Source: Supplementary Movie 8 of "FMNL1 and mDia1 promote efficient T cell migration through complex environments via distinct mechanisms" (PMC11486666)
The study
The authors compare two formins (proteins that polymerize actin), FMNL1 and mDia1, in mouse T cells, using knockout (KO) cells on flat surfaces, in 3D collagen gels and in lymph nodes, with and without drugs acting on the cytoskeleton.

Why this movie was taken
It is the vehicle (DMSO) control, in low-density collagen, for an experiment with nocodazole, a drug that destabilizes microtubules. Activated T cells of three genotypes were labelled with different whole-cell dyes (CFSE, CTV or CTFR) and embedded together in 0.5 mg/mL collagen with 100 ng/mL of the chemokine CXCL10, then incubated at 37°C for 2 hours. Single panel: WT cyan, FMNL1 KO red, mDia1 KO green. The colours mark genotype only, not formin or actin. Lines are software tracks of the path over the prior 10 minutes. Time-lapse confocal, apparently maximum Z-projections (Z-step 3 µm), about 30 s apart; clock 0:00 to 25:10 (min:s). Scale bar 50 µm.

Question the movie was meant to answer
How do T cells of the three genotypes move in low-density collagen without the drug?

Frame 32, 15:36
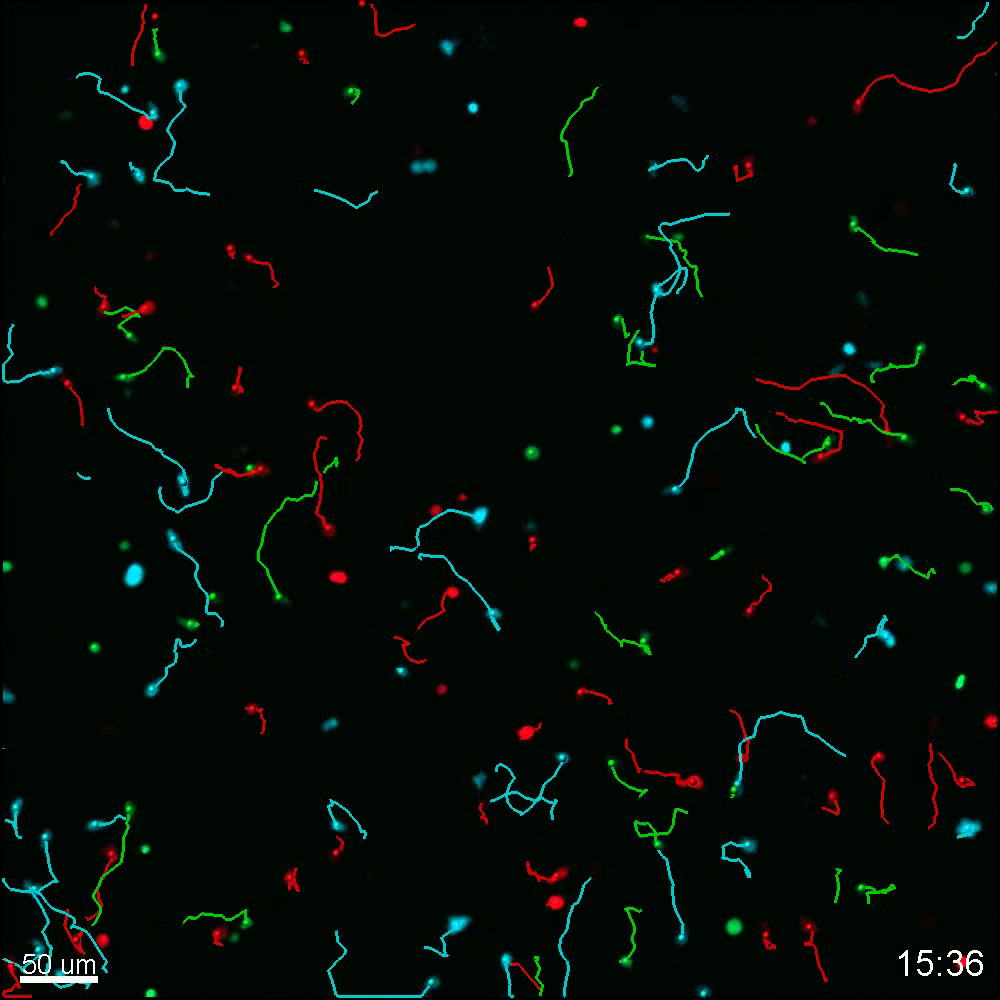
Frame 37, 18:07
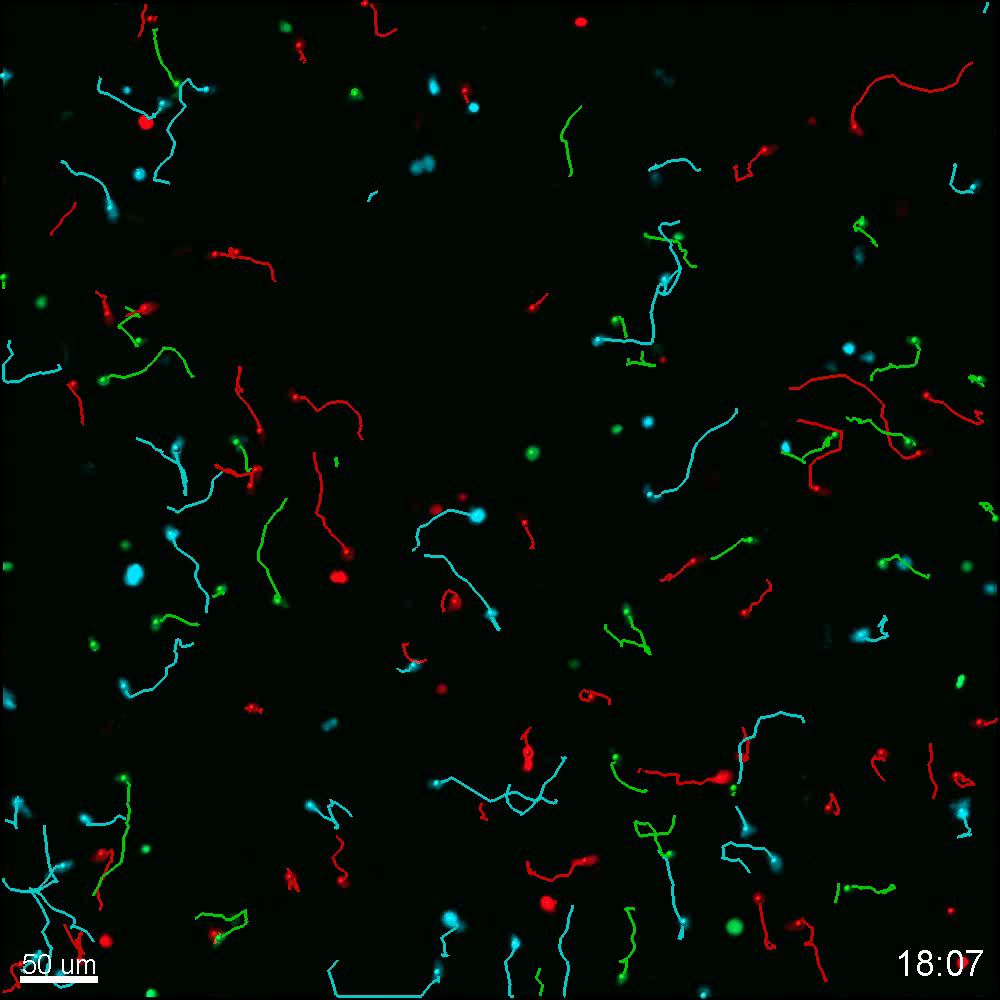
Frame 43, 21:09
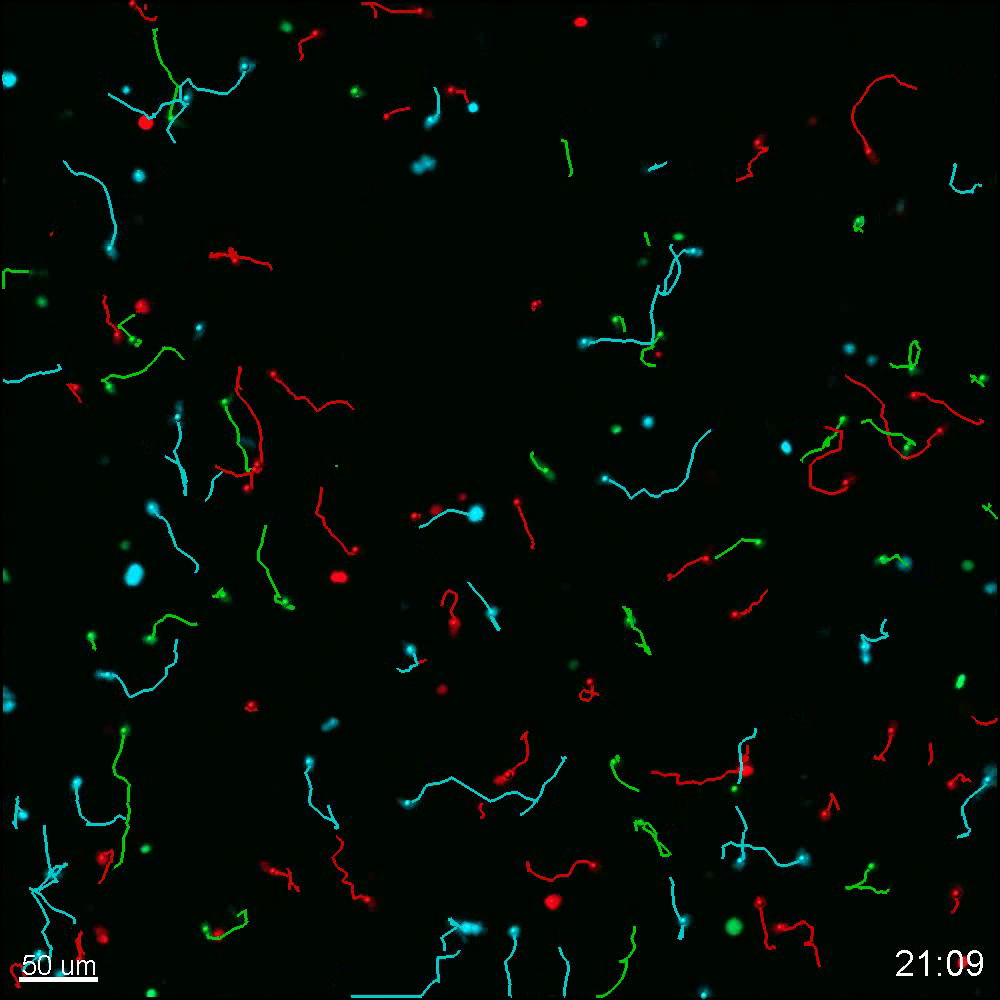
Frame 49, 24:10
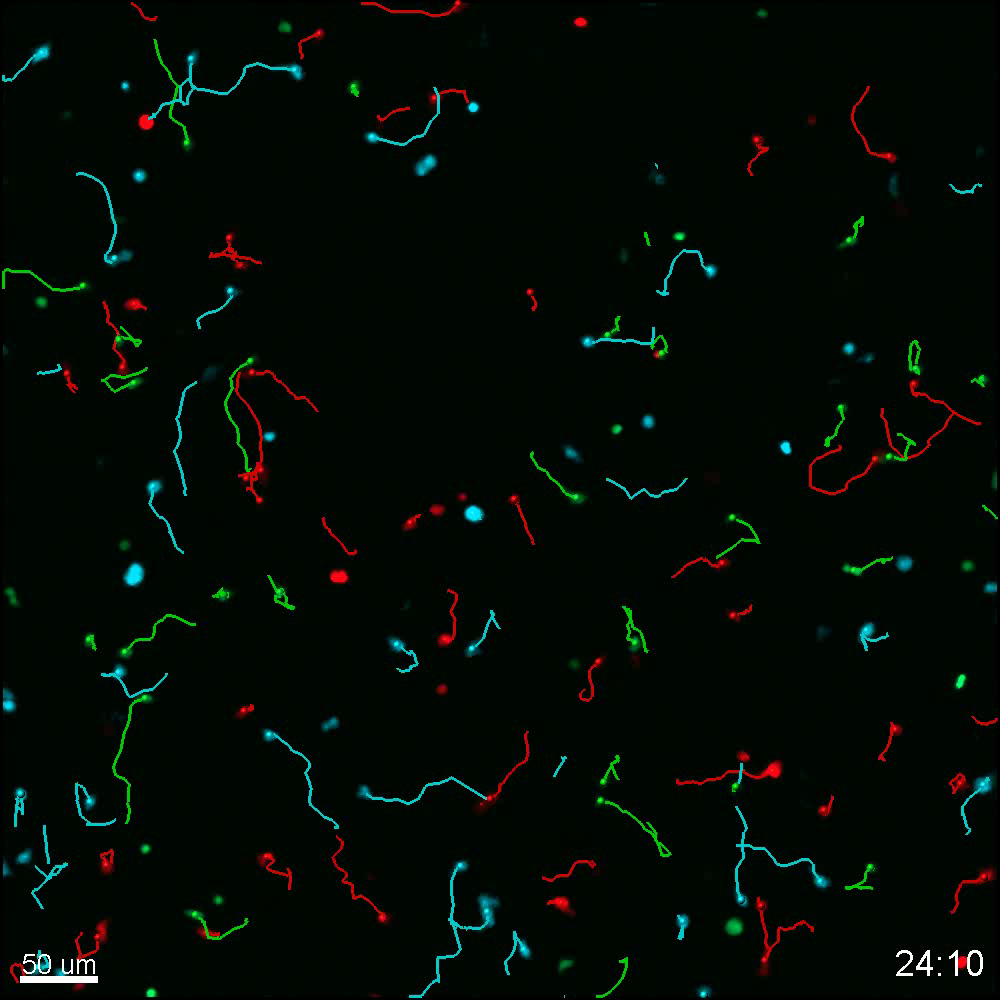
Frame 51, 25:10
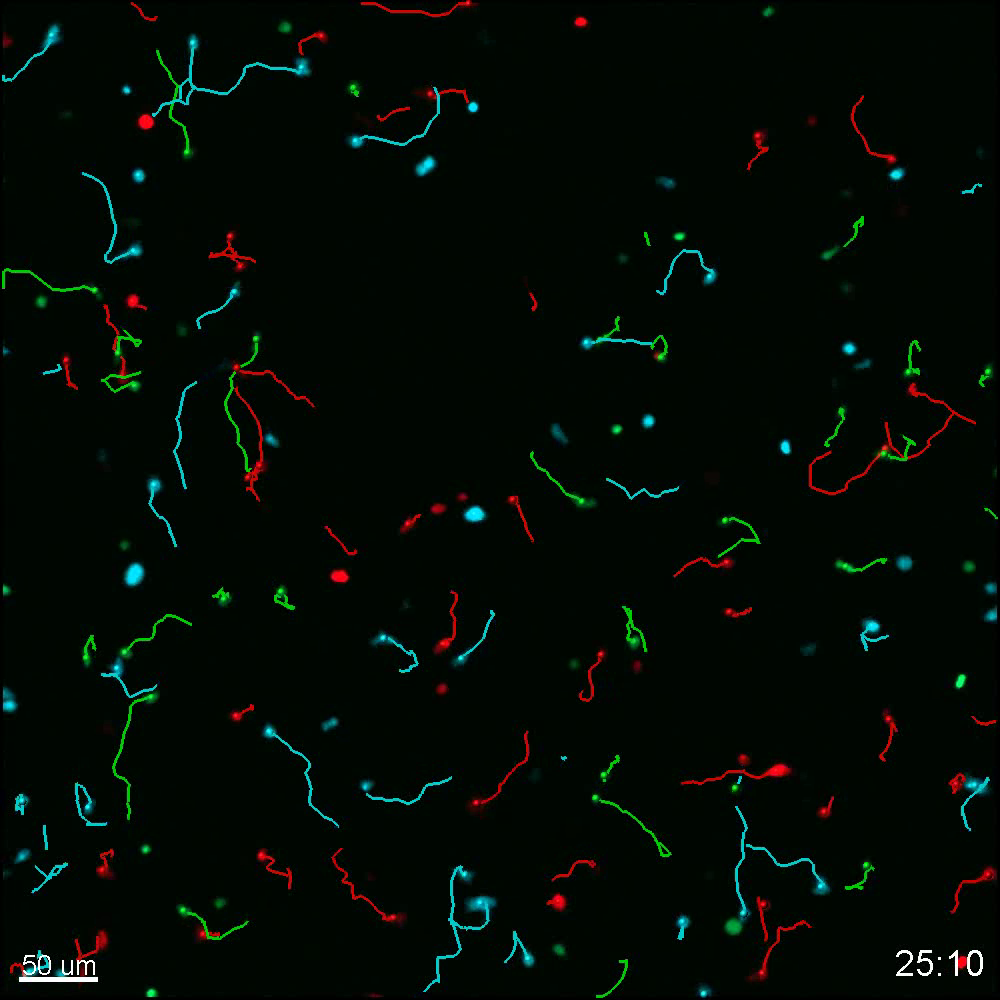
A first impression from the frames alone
Two cells of different genotype leave parking places at about the same time, in the same direction and along one line that the mDia1 KO cell had used before. Seen: the mDia1 KO cell runs in along a nearly straight line early in the movie, parks from about 7:00 to 14:00, then from about 15:06-15:36 returns along nearly the same line. The FMNL1 KO cell about 30 µm behind had barely moved and starts in the same interval. It crawls the same way, its path forms an almost end-to-end extension of the mDia1 KO path, and it stops close to where the other had parked. Inference: both may be on one fibre bundle or channel, and a pull or release of tension, or a local soluble cue, may have started both. The notes mention route reuse but not the shared start. One pair can coincide by chance, and the projection may hide different depths.

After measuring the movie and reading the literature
Two T cells leave together, probably by chance
Two T cells parked about 30 micrometres apart in a collagen gel set off within about a minute of each other in the same direction, but this is one pair, and in its movie shuffled start times produce at least one such pair about 30% of the time.

What cannot be tested comes first: cell depth, a shared fibre, tension and soluble cues are all invisible in this projection. What follows concerns timing and geometry in one pair of cells.

The event is there. An mDia1 KO cell runs in, parks for about eight minutes and goes back along nearly its own line. An FMNL1 KO cell parked about 30 µm behind begins its main run within about a minute, on a heading 6° different, and stops beside the vacated spot. The field did not jump.

Details weaken a release story. The red cell had already crept 3-7 µm toward the green cell before it left, and it passes 3.5-6 µm to one side of the green line rather than entering it. Another cell left its pause at nearly the same time in a different direction, and another kept moving the opposite way. No immobile cell lies closer than 96 µm, so a local pull cannot be measured.

Do paired departures exceed chance? In Movie 8 the strict test finds one pair among 69 starts, the focal one; shuffled start times give 0.33 on average and at least one in 30% of shuffles. Looser criteria give one against 1.29. Neighbour headings are uncorrelated at 6-40 µm. Resembling pairs occur in three of four other movies, each at its chance rate. Pooled, there are 5 pairs against 2.73 (p=0.13). Ten of twelve overlapping settings lie above the shuffled mean and one reaches p=0.022, so a small excess is not ruled out. The test is weak: planting one extra pair is detected 17% of the time, two 98%. The focal pair was also chosen after being seen.

The ingredients are ordinary. In collagen, T cells alternate runs with scanning, follow fibres and cross some regions repeatedly, with weak forces (PMC2276041). Pauses can be spontaneous (PMC5747518). T cell recruitment by T cells in collagen was described with cognate antigen (PMC7669268), absent here.

The paper draws both paths in Figure 6A without comment; Figure 4 and Supplementary Figures 2, 4 and 5 give population measures.

Seen: the coincidence and its geometry. Measured: no significant excess in this movie, with a weak pooled lean upward. Inferred: chance timing, perhaps in a shared gel texture. Verdict: a genuine coincidence, with coupling neither shown nor fully excluded.

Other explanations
1. Shared fibre or gap, independent timing, about 30% (compatible with the best explanation). For: near-collinear paths; T cell contact guidance is established. Against: red stays 3.5-6 µm to the side of the green line and detours. Fibre and z untested.

2. Mechanical release by the leader's departure, 5%. For: timing. Against: red had crept 3-7 µm before green left; T cells exert weak forces, do not contract the gel, and fibres spring back. Not properly testable: the nearest immobile cells are 96-101 µm away (4 cells); they shift <0.8 µm, which says nothing about 30 µm.

3. Red stimulates green, 5%. For: red's creep toward green starts first. Against: about 30 µm gap without visible contact.

4. Local soluble cue, 5%. For: another cell left at frames 32-33. Against: it took a different direction, and another red cell kept moving the opposite way; no heading correlation of neighbours. A cue that changes speed but not direction is not excluded.

5. Stage jump or drift, <1%: excluded by immobile cells. Overlay lines misled my tracker at frames 33-36; the focal red track was stitched by hand after viewing.

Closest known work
Nearest: PMC2276041 (Friedl & Bröcker 2000, opened by passages). T cells in 3D collagen alternate persistent runs with local scanning, some gel areas are crossed by many paths and others rarely, and fibres guide cells. Same: stop-go and path sharing. Differs: no synchronised neighbour starts in the passages read. What would be left as new is coupled starts, which are not shown here.

PMC11486666 (source, opened): same paths drawn; no pair analysis.

PMC5747518 (opened by passages): spontaneous pauses linked to Orai1 calcium signals without cell contact or antigen. Differs: confined channels and lymph node, no pairs.

PMC5647329 (opened by passages): back-and-forth and intermittent T cells in inflamed lung. Differs: tissue.

PMC7669268 (opened by passages): CTLs in collagen recruit others by CCL3/CCL4 at cognate tumour. Differs: needs antigen engagement.

PMC8956187 (abstract only): single cells align matrix and reinforce their own guidance.

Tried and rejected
Field drift or jump: rejected. Wider co-directional windows without the axial condition in Movie 8: not significant (lowest p 0.06 at 100 µm, 3 frames). Own-path retracing: 3 of 69 post-pause runs in Movie 8; in Videos 4, 9, 6, 10: 10/57, 9/84, 2/18, 13/58 (automated and approximate). Results against my reading: Movie 9 (nocodazole) has excess co-directional starts within 100 µm (12 against 5.9, p=0.012; 29 against 17.9, p=0.007), though not in the axial test; all starts within 60 µm regardless of direction were in mild excess in Movie 10 (p=0.02-0.04; a check, which had no 6 µm minimum to remove double detections); and the pooled axial test reaches p=0.022 in one of 12 settings. These are leads, uncorrected for many tests.

